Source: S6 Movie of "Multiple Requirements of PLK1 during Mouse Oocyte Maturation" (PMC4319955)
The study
The authors treat live mouse oocytes with BI2536, a small-molecule PLK1 inhibitor, at chosen times and use live imaging and immunostaining to test what PLK1 does during meiosis.

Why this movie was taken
The inhibitor was added late, at metaphase I (6.5 h after induction of meiotic resumption), to test PLK1 at this stage separately from its possible earlier roles. Left: control oocyte (DMSO). Right: oocyte given 100 nM BI2536. (The caption says top and bottom, but the panels are labelled side by side.) Green is securin-EGFP, a substrate of the anaphase promoting complex/cyclosome (APC/C), whose level is used as a readout of APC/C activity; red is H2B-mCherry (chromosomes). At the start the control metaphase plate is seen from the top of the spindle. Confocal time-lapse; the clock gives time after BI2536 addition (hh:mm), 00:30 to 05:50, 33 frames, so about 10 min apart. Scale bar 20 µm.

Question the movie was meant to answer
How do the securin-EGFP signal and the chromosomes behave over time in each oocyte after the addition?

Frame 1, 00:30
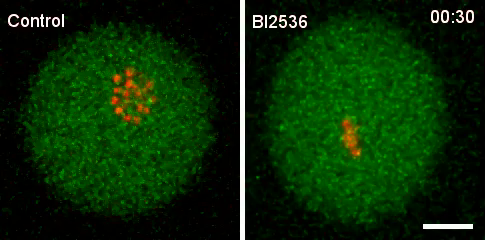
Each cell is a mouse oocyte in meiosis I, whose 20 bivalents (paired homologous chromosomes) are held together by cohesin on the chromosome arms. Securin keeps the protease separase inactive. Once kinetochores are properly attached and the spindle checkpoint eases, APC/C-Cdc20 marks securin and cyclin B1 for destruction; separase then cuts arm cohesin, homologues part, and one set leaves in the first polar body. Securin-EGFP therefore reports APC/C activity by disappearing, and H2B-mCherry shows whether the chromosomes follow. Adding BI2536 only now asks whether PLK1 is still needed once the metaphase I spindle has formed, either for APC/C activation or for the separation that follows it.

Thirty minutes after addition, both oocytes are still in metaphase I. Securin-EGFP fills the cytoplasm of both at broadly similar levels, so separase is probably still held in check. The control's bivalents lie as separate bodies across a disc, a plate seen down the spindle axis; the treated oocyte's form a compact bar, as expected of a plate seen edge-on. That contrast comes from viewing angle and is not evidence of a drug effect. The spindle is unlabelled, so its condition can only be inferred from the chromosomes. Neither oocyte has separated its homologues or formed a polar body.

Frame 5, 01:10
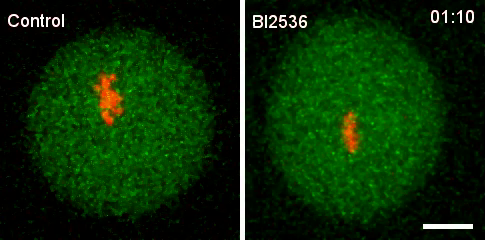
The control oocyte's metaphase I spindle has turned while the cell is still waiting for anaphase. Its bivalents, first spread across a disc, draw into an oblique band and reach a nearly edge-on plate by 01:00, so the spindle axis now lies closer to the image plane. This supports reading the earlier difference between the oocytes as one of viewing angle. Mouse oocyte spindles are known to be moved by cytoplasmic actin toward the cortex before division, and that may be turning this one, though the whole cell rolling in its drop would look the same.

A few control bivalents protrude from the plate at 01:10, but there are no two separating sets. The treated oocyte keeps its compact plate with only a slight tilt, so about 70 minutes of PLK1 inhibition has not visibly scattered its chromosomes. Securin-EGFP shows no clear fall in either cell, so strong APC/C-driven destruction has not begun, and the drug's effect on it cannot yet be judged.

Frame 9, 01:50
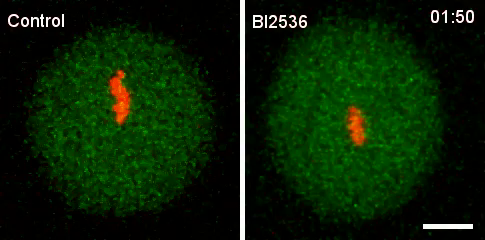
Both oocytes are probably beginning to destroy securin while their homologues are still joined. Securin-EGFP holds roughly level in both until 01:20, then falls by 01:50 to about three quarters of its starting level in the control and about four fifths in the BI2536-treated cell. Bleaching alone should have dimmed both from the first frame, so the late onset favours destruction. Both cells step down together at 01:30, however, and steady H2B-mCherry argues against lost focus but not against weaker EGFP excitation. In other mouse oocytes securin destruction starts more than two hours before separase becomes active (PMC8280194), so an early decline with the plate intact is expected. If the fall is real, APC/C is starting to act in both cells, and PLK1 inhibition has not prevented that start.

The control's bivalents shift about within the plate and end up in a narrower, slightly bent file, with one still standing off its end at 01:50. Bivalents settling onto the spindle equator and further turning of the spindle would both give this. The treated plate stays compact and tilts slightly. Neither oocyte shows two separating sets, so enough securin (and cyclin B1-CDK1, which also restrains separase) presumably remains to protect arm cohesin.

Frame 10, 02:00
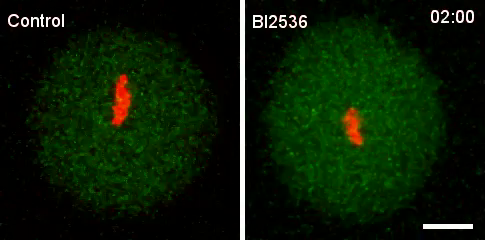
The control oocyte now destroys securin clearly faster than the BI2536-treated one. Its cytoplasmic securin-EGFP drops within ten minutes from about three quarters to half of its starting level, and the chromosomes lose much of their overlapping EGFP signal while H2B-mCherry stays strong. A step this size in one cell is hard to put down to bleaching, so APC/C-Cdc20 is probably now strongly active there. The treated oocyte slips only from about 80 to 75%. The two had declined nearly in step until 01:50, so what the treated cell lacks is the acceleration, not necessarily the start. PLK1 inhibition may be slowing APC/C, either directly or by keeping the spindle checkpoint on through poorer kinetochore attachment, but a simple timing difference between two single oocytes would look the same so far.

The control's bivalents close into a straighter, tighter plate, with the one at its end now drawn in line. Homologues remain together in both cells, so in the control securin is falling before separase has visibly released arm cohesin.

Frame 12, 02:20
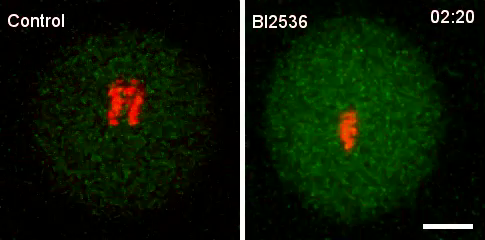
The control oocyte enters anaphase I: separase has evidently been freed and has cut enough arm cohesin for the homologues to part. Its securin-EGFP keeps fading to a faint remnant, yet the bivalents still form a single plate at 02:10. By 02:20 they have split into two roughly parallel sets about 7 µm apart. Slow securin loss followed by abrupt separation fits a threshold, with separase probably held back until little securin and cyclin B1-CDK1 remain. Chromosome material still spans the gap near one end of the sets, either late-resolving homologues or chromosomes overlapping in depth. The sets part within the image plane, confirming that the spindle had turned side-on.

The BI2536-treated oocyte keeps most of its securin-EGFP and a single compact plate that only changes tilt. This strengthens the case that its APC/C is weakly active or delayed. Weak APC/C activity alone could explain its joined homologues, so whether PLK1 is also needed for cohesin removal remains untested here.

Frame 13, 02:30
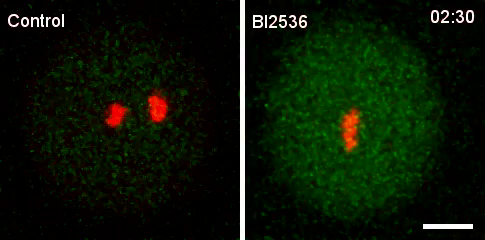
The control oocyte completes homologue separation and its anaphase spindle pulls the two sets far apart. Their centres move from about 7 to 17 µm apart in ten minutes, about 1 µm per minute. The material that bridged the gap at 02:20 is gone and no lagging chromosome is visible, so arm cohesin has probably been cut on all bivalents. Each set also draws into a shorter, denser cluster, as expected when chromosomes converge toward a spindle pole, with elongation between the poles probably adding to the distance. Securin-EGFP falls further, to about a fifth of its starting level, so APC/C is still active after the homologues part.

The movement is lopsided: one set stays near the cell centre while the other advances toward the cortex. In other mouse oocytes, CDK1 inactivation drives an actin-based spindle movement into the cortex after anaphase starts, which makes it protrude (PMC6168559). The same may be happening here and would prepare an unequal division, but no polar body has formed yet.

The BI2536-treated oocyte retains abundant securin-EGFP and one plate with only a slight change in outline, so separase is probably still restrained there. A long delay and a true arrest cannot yet be told apart.

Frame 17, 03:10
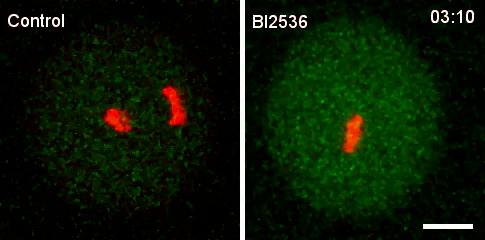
The control oocyte has finished the fast part of anaphase I and is settling into a late anaphase or telophase state. Its outer homologue set moves toward the cortex mostly by 02:40, then holds. The sets end about 23 µm apart at 03:10, with the last gain coming largely from the inner set drifting back inward. The outer set widens into a curved bar across the spindle axis, undoing the compaction noted at 02:30. It may be spreading beneath the cortex or inside a forming polar body, but with so little EGFP the cell's outline cannot show whether cytokinesis has begun.

The inner set stays condensed and loosens slightly by 03:10, compatible with passage toward meiosis II, although no new plate is evident. Securin-EGFP stays low, so it has not detectably re-accumulated.

The BI2536-treated oocyte shows no sustained securin loss and keeps one compact plate. Now 50 minutes behind the control's anaphase, its APC/C seems strongly restrained, and ordinary timing differences are a less comfortable explanation.

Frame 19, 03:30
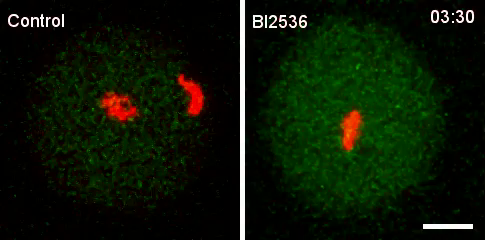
The control oocyte moves its outer homologue set on to the cell edge, most likely for extrusion into the first polar body. The sets go from about 23 to 29 µm apart, mostly by 03:20, so the hold at 03:10 was only a pause. The outer set bends into a crescent bowed outward along the faint EGFP margin, as if pressed under the cortex or the wall of a budding polar body. Late spindle elongation or cortical protrusion could both drive this; no cleavage furrow is resolvable.

The inner set opens into a looser, ring-like group with a gap, while its chromatin stays condensed. Oocytes normally enter meiosis II without rebuilding a nucleus, so these chromosomes may be rearranging on a new spindle, although a change in tilt could contribute. Securin-EGFP remains low.

The BI2536-treated oocyte keeps its plate intact. Its securin-EGFP dims slightly at most, too little to separate slow APC/C activity from bleaching.

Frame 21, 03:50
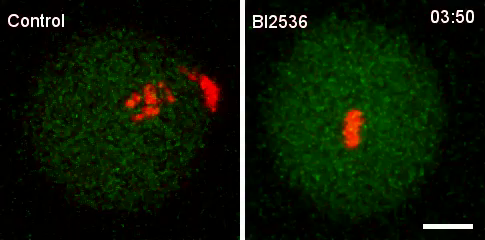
The control oocyte is leaving meiosis I and appears to be preparing its retained chromosomes for meiosis II. The inner set opens into a broader mesh by 03:40, then resolves into separate clumps by 03:50 without decondensing, supporting direct passage to meiosis II. The clumps also shift cortexward, faster than the outer set advances, so the sets close from about 29 to 24 µm. A meiosis II spindle assembling near the polar body site would explain this, as might recoil after spindle disassembly or cell rotation. No new plate has formed.

The outer set crosses the margin of cytoplasmic EGFP and lies about 4 µm beyond it by 03:50, strengthening the case for a forming polar body, though no furrow is visible. One end of this set draws out into a thin, fainter tail lying back along the cell margin, perhaps a chromosome or two stretched as the polar body forms.

Control securin-EGFP is recovering: it rises at both 03:40 and 03:50, to about 40% of its starting level, roughly twice its low at 02:30. Synthesis is probably outpacing destruction as APC/C activity falls.

The BI2536-treated oocyte still holds its homologues in one plate, somewhat broader along the spindle axis than at the start (about 6 against 5 µm), which slight tilt could explain. Its securin-EGFP holds near two thirds of its starting level.

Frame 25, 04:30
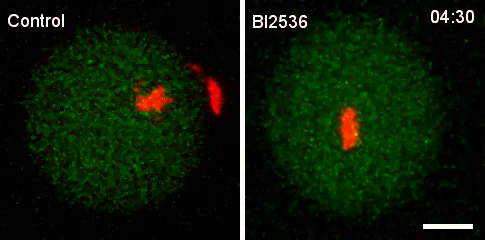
The control oocyte is probably building its meiosis II spindle and gathering its retained chromosomes onto it. The separate clumps of 03:50 draw together by 04:00, form a spiky cluster by 04:10 and tighten into a dense, irregular mass by 04:30, with a little material still outlying. They never decondense, but no clear plate has formed, and cluster tilt may add to the compaction. The two sets stay about 22–25 µm apart, so the earlier approach has stopped. The outer set remains condensed, with its thin tail, now about 7 µm beyond the cytoplasmic EGFP margin, as expected in a first polar body.

Control securin-EGFP climbs from about 40 to nearly 60% of its starting level, mostly by 04:10. This sustained recovery supports re-accumulation as APC/C activity falls, which would restrain separase again and protect the centromeric cohesin holding sister chromatids together. No EGFP recovers around the outer set, which suggests that its chromatin is now shut off from the oocyte's cytoplasm.

The BI2536-treated oocyte still keeps one compact plate more than two hours after the control's anaphase. Its securin-EGFP barely falls over this interval, staying a little above 60% of its starting level, so any destruction is nearly matched by synthesis and triggers no separation.

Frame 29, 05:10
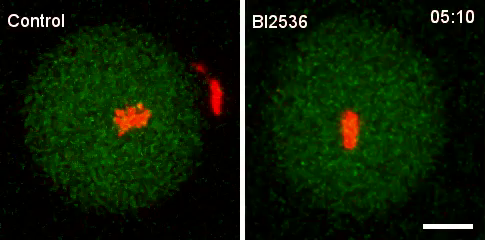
The control oocyte is still organising its meiosis II chromosomes and moves them away from the polar body site, toward the cell centre. The gap between the two sets grows from about 24 to 34 µm, mostly after 04:50, while the outer set stays put. Because the polar body chromatin does not move with it, whole-cell rolling is unlikely; a migrating spindle or cytoplasmic flow could drive this, and depth is unknown. This undercuts my earlier suggestion that the new spindle was settling beside the polar body. Material standing off the cluster at 04:40 rejoins it, making a compact oval by 05:00, but the outline is ragged again at 05:10, so alignment remains incomplete.

Control securin-EGFP continues to recover, to about 70% of its starting level, and now matches or slightly passes the treated cell, supporting renewed synthesis over weak destruction.

The BI2536-treated oocyte keeps its compact plate, changing only in tilt, with no clear further securin loss. Nearly three hours after the control's anaphase, this looks increasingly like a metaphase I arrest.

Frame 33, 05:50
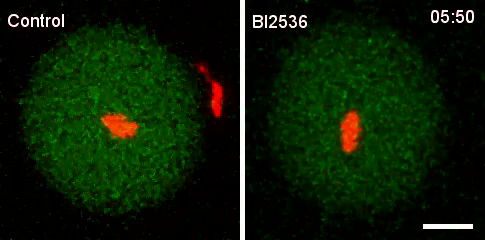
The control oocyte keeps working its meiosis II chromosomes into alignment near the cell centre. They move about 5 µm further from the polar body chromatin, mostly by 05:30, then stop, with the sets about 40 µm apart. Metaphase II spindles are normally held close to the cortex (PMC8448345), so this position is unusual, though depth is unknown. Chromosomes still stray at 05:40, one clear of the group, before all gather into a dense oblique oval at 05:50. Spindle capture of stragglers would explain this, but one compact frame does not establish a stable metaphase II plate. Control securin-EGFP reaches more than 80% of its starting level, clearly above the treated cell, so renewed accumulation is now well supported.

The BI2536-treated oocyte ends the movie in metaphase I, about 3.5 hours after the control's anaphase, with about 60% of its securin-EGFP and one plate that only tilts slightly. In this pair, PLK1 seems needed for full APC/C activation even after chromosome alignment. The compact plate argues against gross misalignment, but checkpoint signalling from subtle attachment faults and direct APC/C restraint remain indistinguishable. The requirement may end as metaphase I proceeds: in another study BI2536 added at 8 h left anaphase timing unchanged and blocked polar body extrusion instead (PMC9993042). A separate PLK1 role in cohesin removal stays untested in this pair.

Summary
In meiosis I, securin and cyclin B1-CDK1 restrain separase until APC/C-Cdc20 destroys them; separase then cuts arm cohesin and homologues part. At 00:30 both oocytes hold joined bivalents and abundant securin-EGFP. The control's plate turns from face-on to edge-on by about 01:00. Securin starts to dim in both cells from about 01:30. The control then accelerates at 02:00, is below a third of its starting level at 02:20, when its homologues separate, and reaches its low, about a fifth, at 02:30, with the sets about 17 µm apart. The outer set reaches the cell edge by 03:30 and then lies outside the cytoplasmic signal, drawn out into a thin tail and with no EGFP recovering around it, presumably in a first polar body. The retained chromosomes stay condensed, disperse into clumps at 03:50 and regroup into a dense mass by 05:50, while securin recovers to more than 80%, consistent with entry into meiosis II. The BI2536-treated oocyte keeps one compact plate until 05:50, about 3.5 hours after the control's anaphase. Its securin falls to about three quarters by 02:00 and then only creeps down to about 60%, so separase probably never became active enough to release the homologues.

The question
The control loses most securin-EGFP by 02:20, separates its homologues at 02:20–02:30 and regains securin steadily from about 03:40. The treated oocyte begins a similar early decline, never accelerates, and keeps its plate throughout (compare 01:50, 02:00, 03:10 and 05:50). The movie answers the descriptive question clearly for this pair. It answers only partly what PLK1 does: the behaviour fits a requirement for full APC/C activation at metaphase I, but one oocyte per condition gives no frequency, and securin alone cannot separate direct APC/C control from persistent checkpoint signalling. Timing may matter, since BI2536 added at 8 h in another study did not delay anaphase (PMC9993042). A separate role in homologue release is untested here. In the study's S7 movie, with BI2536 added on release from a proteasome block, one treated oocyte loses most of its securin yet keeps its homologues joined, while two others separate abnormally.

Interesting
1. The treated oocyte's securin-EGFP ends at about 60% of its start without anaphase. About half of that loss comes between 01:20 and 02:00, overlapping the control's decline, and the rest is slow. Bleaching alone should have acted from the first frame, so a brief or partial APC/C activation balanced by synthesis is the better guess, though bleaching may carry the slow part. In the S5 movie, with BI2536 present throughout, adding the checkpoint inhibitor reversine gives only slow, partial securin loss and no separation, which points beyond the checkpoint for early treatment. Test: image a non-degradable securin-EGFP in parallel, and add reversine together with BI2536 at metaphase I.

2. The control's retained chromosomes move from near the polar body site at 03:50 to near the cell centre, about 40 µm from the outer set at 05:50. Cytoplasmic streaming or faulty cortical anchoring could move a meiosis II spindle. The movement is clear; its cause and depth are not. Test: label spindle and actin in three dimensions and perturb Arp2/3 or formin-2.

3. The treated plate is shorter than the control's, about 13–14 against 19 µm at 02:00, and was already so at 00:30. Tilt cannot shorten the long axis of a disc-shaped plate seen in full, so a smaller spindle, individual variation or an optical section missing the plate's middle are likelier. The plate also widens along the spindle axis from about 5 to 6.5 µm by the end, which tilt, slackening or rising H2B-mCherry could give; confidence is low. Test: measure labelled spindles in three dimensions before and after addition in many oocytes.

